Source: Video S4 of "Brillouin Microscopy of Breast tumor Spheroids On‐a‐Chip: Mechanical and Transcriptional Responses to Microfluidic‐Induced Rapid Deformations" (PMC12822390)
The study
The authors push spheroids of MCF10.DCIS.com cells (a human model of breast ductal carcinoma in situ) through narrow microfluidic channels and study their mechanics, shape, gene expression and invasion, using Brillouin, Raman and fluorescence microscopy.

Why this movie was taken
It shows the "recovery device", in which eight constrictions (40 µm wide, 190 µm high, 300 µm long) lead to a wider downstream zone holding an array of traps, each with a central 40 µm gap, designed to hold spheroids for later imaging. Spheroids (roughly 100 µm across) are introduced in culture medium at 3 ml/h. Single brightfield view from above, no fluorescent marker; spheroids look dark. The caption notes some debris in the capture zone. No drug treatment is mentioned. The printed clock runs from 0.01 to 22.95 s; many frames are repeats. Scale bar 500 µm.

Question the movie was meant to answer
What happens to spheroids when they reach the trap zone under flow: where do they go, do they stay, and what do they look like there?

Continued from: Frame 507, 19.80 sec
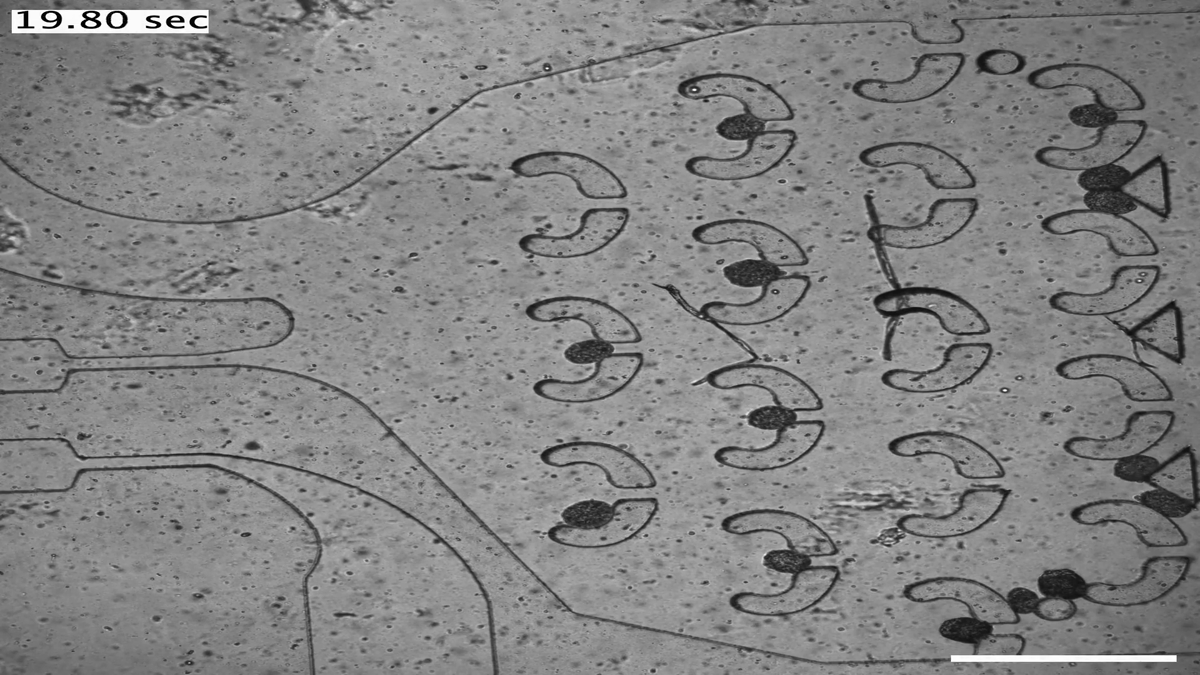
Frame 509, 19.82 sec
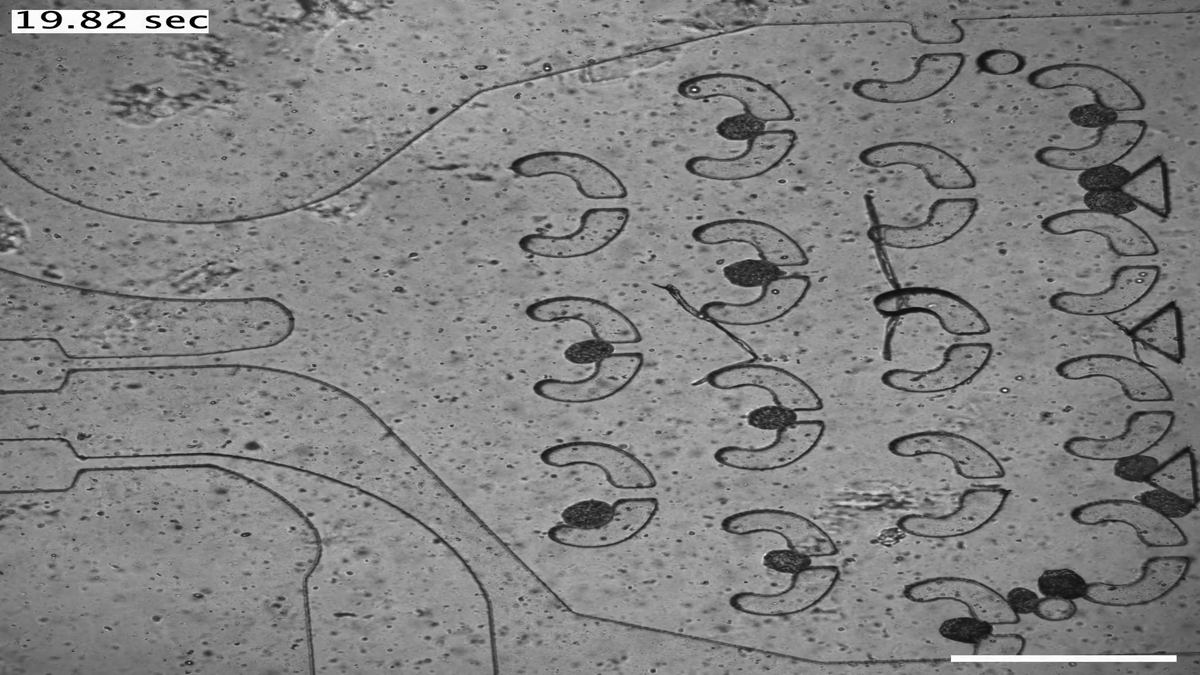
The captives hold against live flow: over this 0.02 s no spheroid arrives, leaves or changes outline, and both visible constrictions hold none. A few cell-sized and smaller particles do move. One streaks out of the upstream constriction at 19.77 s, others pass the last constriction at 19.82 s, and several drift through the array, the clearest at several millimetres per second. The medium is therefore still running and still pressing on the captured tissue, so the stillness reflects a balance of forces rather than a stopped pump.

Most specks stay exactly in place while these particles pass, so they are probably stuck to the chamber surfaces or embedded in them. The moving ones could be debris or single cells carried in with the spheroids or shed upstream; none is seen leaving a captive.

The spheroid on the lowest first-column arm also holds its place and rounded shape although it sits off the gap. Light contact with the arm, local flow or weak surface adhesion could each be keeping it there, and its stillness does not tell them apart. So short an interval says nothing new about slow creep, junction remodelling or viability.

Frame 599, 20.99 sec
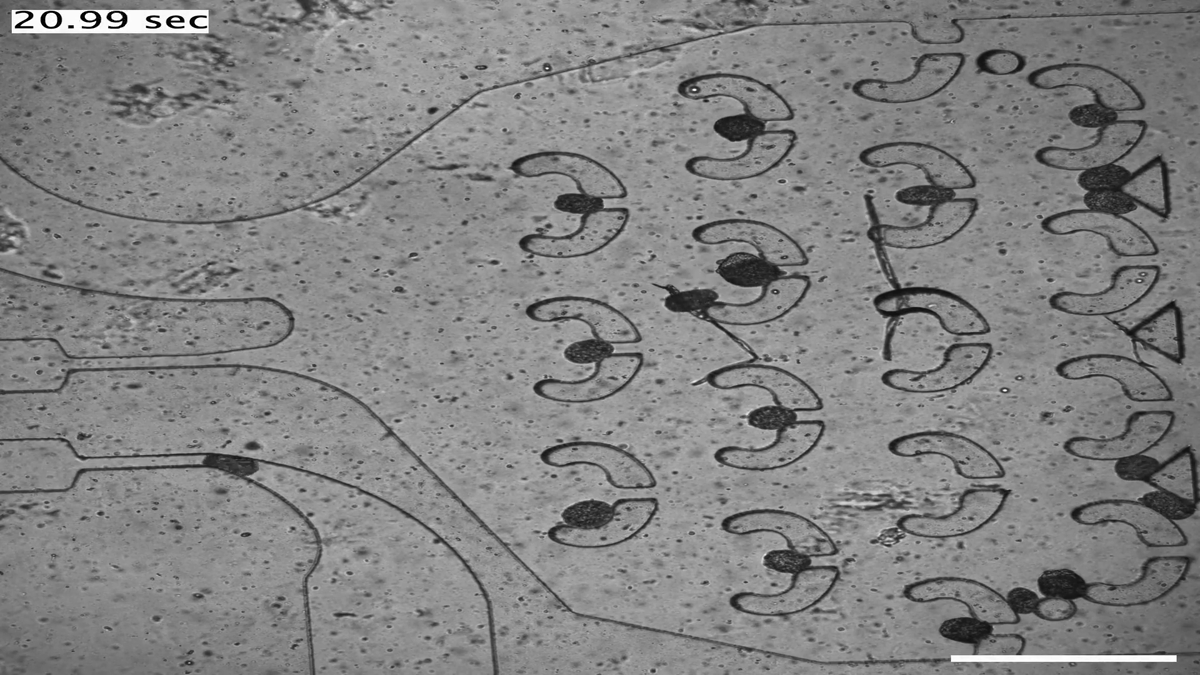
A burst of spheroids now shows that captured tissue does not reliably exclude newcomers from its trap. By 20.61 s one seats in the upper first-column trap, and by 20.84 s another holds in an empty third-column trap. Two others join residents in the upper second-column traps. Their darker, overlapping outlines suggest stacking in the 190 µm depth, probably because medium still leaks over or around the first spheroid. A fifth is slowed almost to rest against the fibre by 20.99 s, so debris can delay tissue too.

One free spheroid at 20.61 s is blunt and longer across the flow, despite the vertical compression. It has probably tumbled while keeping some elongation from the constriction, consistent with elastic recoil followed by slower viscous recovery, although its original shape is unknown.

Spheroids reach the array in trains because they enter the device in trains: at about 20.2 s the upstream constriction holds a plug about 260 µm long, probably two spheroids end to end, and two free ones enter the array close together at about 20.5 s. Others squeeze into its mouth at 20.61 and 20.99 s; the first is through within about 0.05 s, far faster than the half-second entries seen earlier. The oblique spheroid at the lowest post keeps creeping, about 9 µm since 19.82 s. Newcomers and residents show no obvious break-up.

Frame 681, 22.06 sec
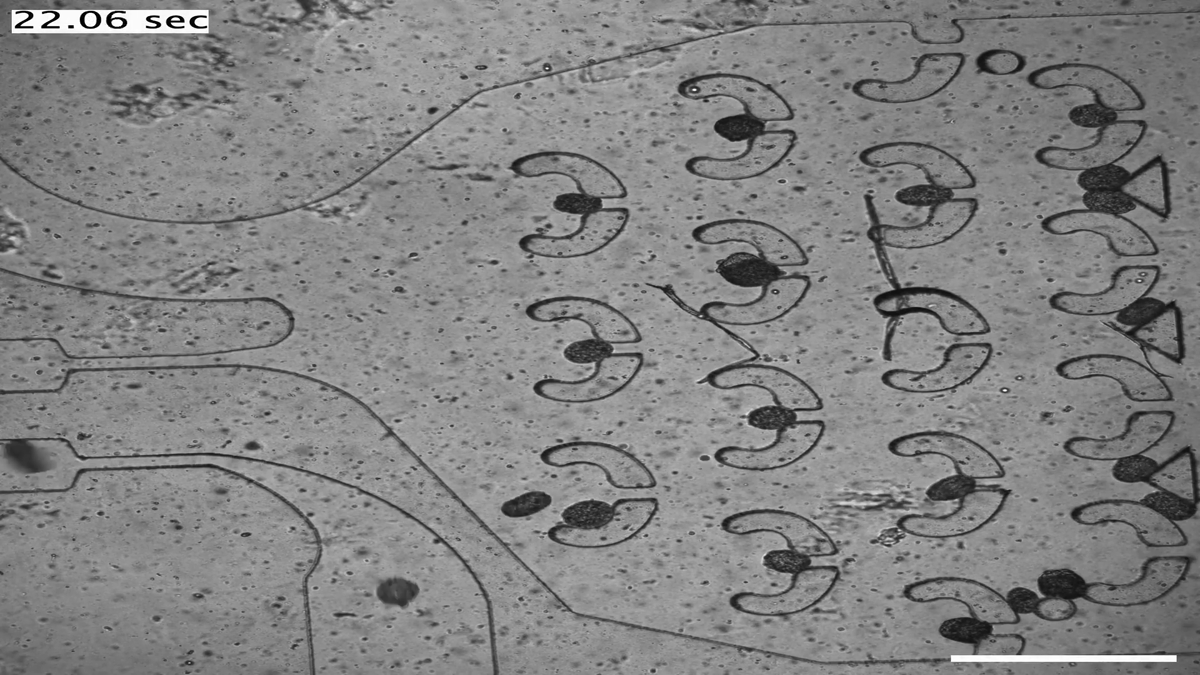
Flow frees the spheroid from the fibre, which only delayed it, and carries it to another off-gap stop. By 21.18 s it has slid below the fibre, and by 21.33 s it looks rounder and paler, consistent with elastic recoil, rotation or both. It pauses again on the third-column fibre at about 21.4 s, bypasses the empty trap there and lodges at the middle triangular post by 21.70 s.

Another spheroid enters the lowest fully visible third-column trap by 21.88 s and reaches its gap by 22.06 s. Its slimmer, oblique outline suggests rotation plus yielding under suction. A further oval is still free beside the occupied lowest first-column trap.

At the upstream constriction, one spheroid appears to help another through. A small one sits at the mouth from about 21.43 s and creeps only some 45 µm in 0.3 s. At about 21.78 s a larger one docks behind it, and the small one then slides fully inside by 21.85 s. The larger spheroid probably seals the funnel better, so pressure builds behind both; a push by direct contact is also possible. Two plugs share the constriction at 21.88 s, and they leave separately at about 21.98 and 22.06 s. A cell-sized speck newly visible near the second column could be a shed cell or debris, but no spheroid visibly fragments.

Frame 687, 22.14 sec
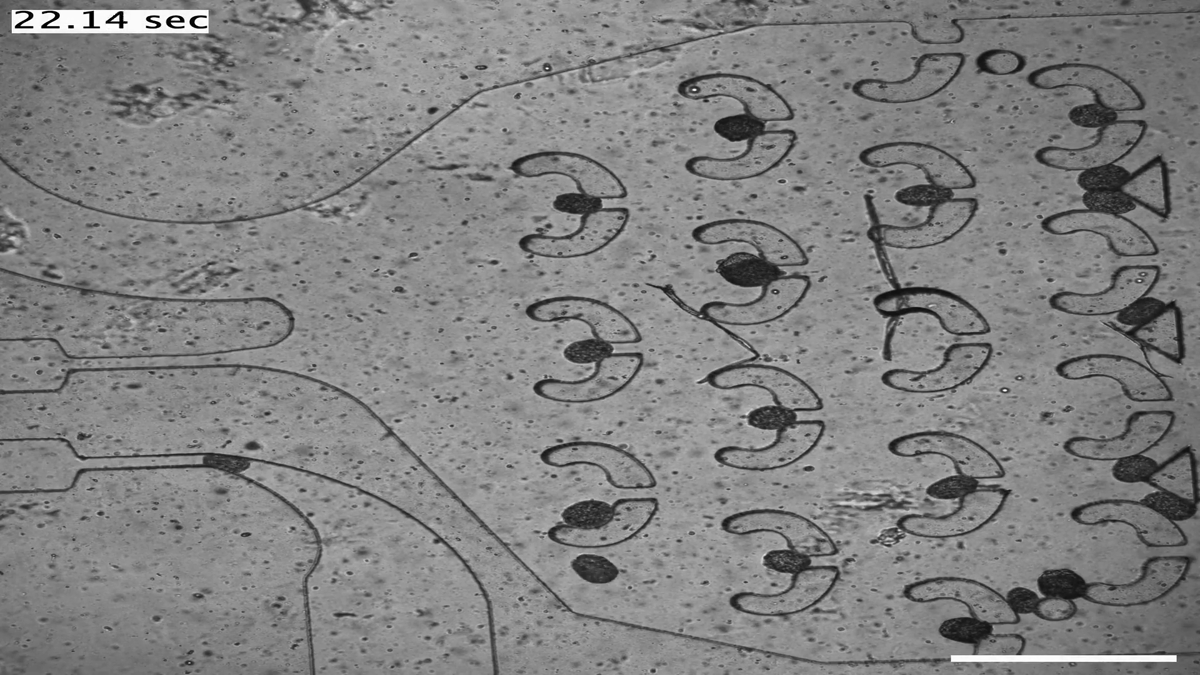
A spheroid is being squeezed into the upstream constriction. It sits at the mouth at 22.09 s as a bulging oval, then creeps inward by about 40 µm and narrows by 22.14 s. That is far slower than the jumps of free spheroids between frames, so resistance from cell cortices and junctions probably limits entry, as in micropipette aspiration, while pressure makes the tissue yield. This is the third spheroid to arrive there within about 0.7 s, which keeps the train supplying the array.

The free oval touches the lowest first-column arm, pivots around it and passes on, its long axis turning. It tumbles as one cohesive body without visible sticking, even while it brushes past the occupied trap, so brief contact with wall or resident tissue is too weak to stop it. The captives in the gaps stay put.

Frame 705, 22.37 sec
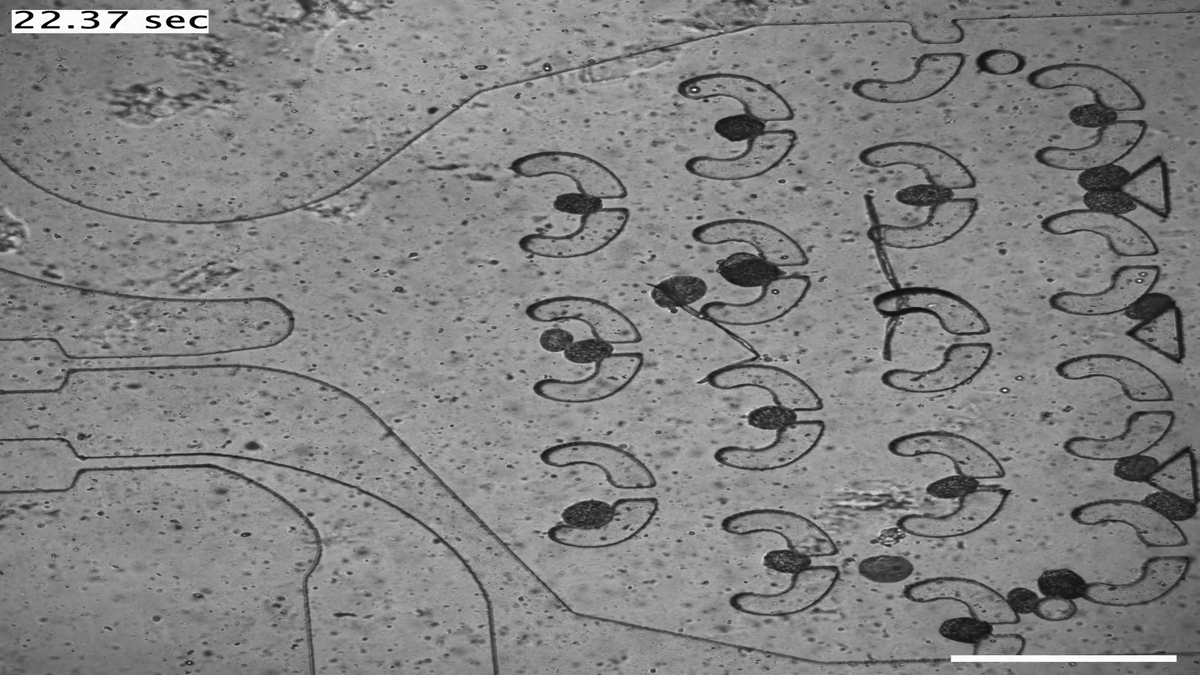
The spheroid at the upstream constriction completes its passage, and entry, not transit, is the slow step. It creeps at the mouth until about 22.22 s, lies inside as a long narrow plug at 22.27 s, and by 22.29 s a blurred, broader oval is in the chamber beyond. It lengthens from about 100 to 115 µm as it is drawn in. Cortices and junctions probably resist until the tissue is thin enough, then it slides and recoils elastically within about 0.03 s, though blur hides its exact shape.

A large and a small spheroid reach the array touching or overlapping at 22.29 s and are apart by 22.32 s. They are most simply separate spheroids travelling together rather than one torn apart: a small and then a large plug left the upstream constriction one after the other at 21.98 and 22.06 s, and these are the next two to arrive. The small one settles against the resident of the middle first-column trap, while the large one passes above and meets the fibre.

The free oval tumbles past the lowest second-column trap, still whole. The captive at the middle triangular post slips slightly around its tip, so that hold is not rigid.

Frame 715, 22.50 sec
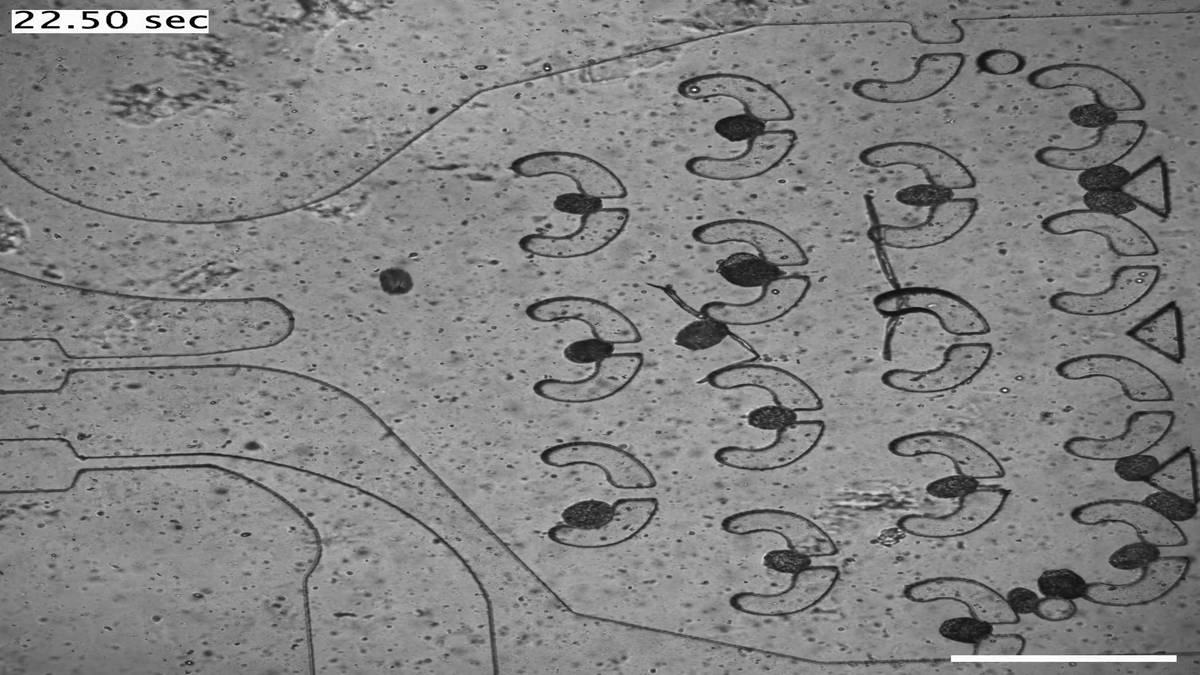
Two spheroids now meet opposite fates: one sheds its weak hold and another finds a firm one. The captive at the middle triangular post slides over the tip by 22.43 s and is gone by 22.48 s, so friction and any surface adhesion were too weak to keep it. The free oval brushes the residents at the round pillar, does not stick, and seats at the lowest last-column gap by 22.50 s, smaller and darker, consistent with rotation and wedging.

In the middle first-column trap, the small spheroid overlaps the resident at 22.40 s and is no longer separate by 22.48 s. It is probably stacked in depth, since the outline there is now darker; merging within 0.1 s is not plausible. The larger spheroid slides down the fibre, pivoting intact around the trap arm.

A plug about 118 µm long fills the last constriction at 22.48 s, and by 22.50 s a compact, angular spheroid about 80 by 95 µm enters the array. They are probably the same: one spheroid left the upstream constriction at 22.29 s, and only one plug then crosses the last. Its tissue has thus recoiled within about 0.03 s, while the angular outline suggests that recovery is not complete.

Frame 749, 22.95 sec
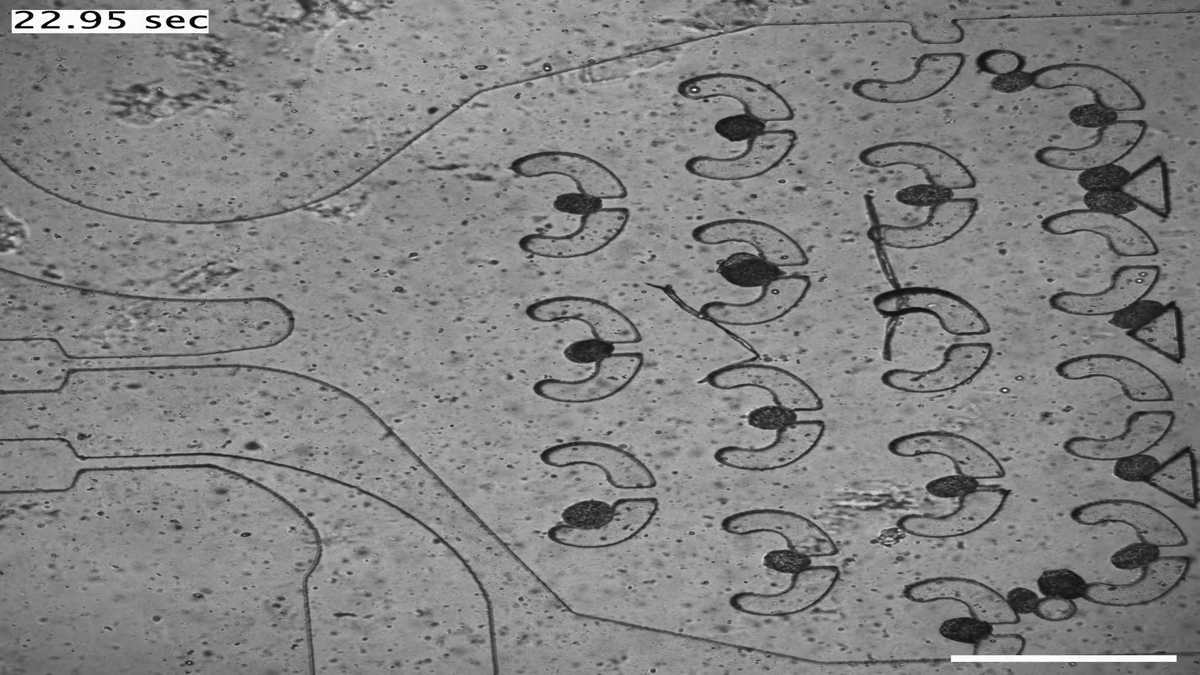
Flow rearranges the weakly held spheroids while gap-held tissue stays put, so retention depends on where a spheroid lodges as well as on its cohesion. The large spheroid leaves the fibre by 22.58 s, is pale and broad near the third-column fibre at 22.63 s, and reaches the middle triangular post by 22.74 s. It then becomes narrower and darker, jammed between the post and a trap arm. This is probably rotation plus compression in a cohesive tissue, not volume loss. The angular spheroid passes above the array and lodges at the upper round pillar by 22.74 s, again outside a gap.

At the lowest triangular post, the oblique spheroid has been creeping between post and arm since 18.84 s, slowing to a few micrometres per second by about 22 s. From about 22.6 s it speeds up, slides out past the end of the post after 22.87 s and is gone by 22.95 s. Its slow creep thus ended in escape once the tissue had probably worked past the tightest part; the plugging of the nearby lowest last-column gap at 22.50 s may also have sent more flow its way. The resident stays. No spheroid visibly fragments, but viability and slower injury remain untested.

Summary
Each MCF10.DCIS.com spheroid behaves as a cohesive, soft tissue. Flow squeezes it through constrictions in series, where it enters slowly, slides through and springs open within about 0.03 s, then carries it into the array. It stops where pressure, tissue resistance and wall support balance. Cell–cell adhesion probably keeps it whole, and cortical tension probably limits squeezing through gaps.

Six spheroids were already lodged at 0.01 s. By 4.22 s the array held about fourteen, after second-column captures, jamming at the lower round pillar and stacking in the lowest third-column trap. These had matches at 18.68 s. The middle first-column trap filled by 18.84 s, and more spheroids arrived from about 20.4 s. By 22.95 s about 19 outlines were visible, 11 of them at gaps; five newcomers seen merging into occupied outlines bring the probable total to about 24.

Off-gap holding was less secure: one spheroid slipped from the middle triangular post by 22.48 s, and another crept past the lowest post for about 4 s before escaping by 22.95 s.

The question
The movie answers this partly. Spheroids go to trap gaps, but also to posts, pillars, trap arms, occupied traps and, briefly, a fibre; others bypass empty traps. Where they go is clear at 4.22, 19.56 and 22.95 s. Gap-held spheroids stay: none was seen to leave, although drifting particles show that medium was still flowing during quiet periods such as 19.56–19.82 s, and the earliest were present from 0.01 to 22.95 s. Those resting elsewhere may hold, roll, creep or slip away, as the lowest post shows between 18.68 and 22.95 s. Trapped spheroids look dense, oval or angular and outwardly whole, without obvious fragmentation. Stacking hides some of them, 4.28–17.51 s is not shown, and brightfield cannot establish viability, internal injury or holding over the hours needed for later imaging.

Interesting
1. Entry, not transit, limits passage through a constriction. Spheroids waited at the mouth from under 0.1 s to about half a second (3.60–4.2, 17.51–18.0 s), then crossed and broadened within about 0.03 s. A small one went in only after a larger one docked behind it (21.43–21.85 s). Cortical and junctional resistance may set the wait, together with how well the tissue seals the mouth; recoil is mainly elastic. Confidence is high for the sequence and moderate for the cause. High-speed tracking with measured pressure, with and without blebbistatin or E-cadherin blocking, would test it.

2. Some freed spheroids stayed oblong or angular while tumbling (20.61, 22.06, 22.50 s), perhaps keeping residual strain from cell rearrangement. Confidence is low to moderate, since they may have been irregular beforehand. Tracking individuals before and after passage in two views, with labelled nuclei, would separate retained strain, rotation and original shape.

3. Touching spheroids slid or rolled without visible fusion, the free oval brushed residents without sticking (22.43–22.50 s), and one spheroid crept between walls until it escaped. Adhesion at spheroid surfaces may form too slowly under flow, although cells within each stay bound. Confidence is high for the sliding and low for the cause. E-cadherin and matrix staining, plus timed contact before pulling pairs apart, would test it.

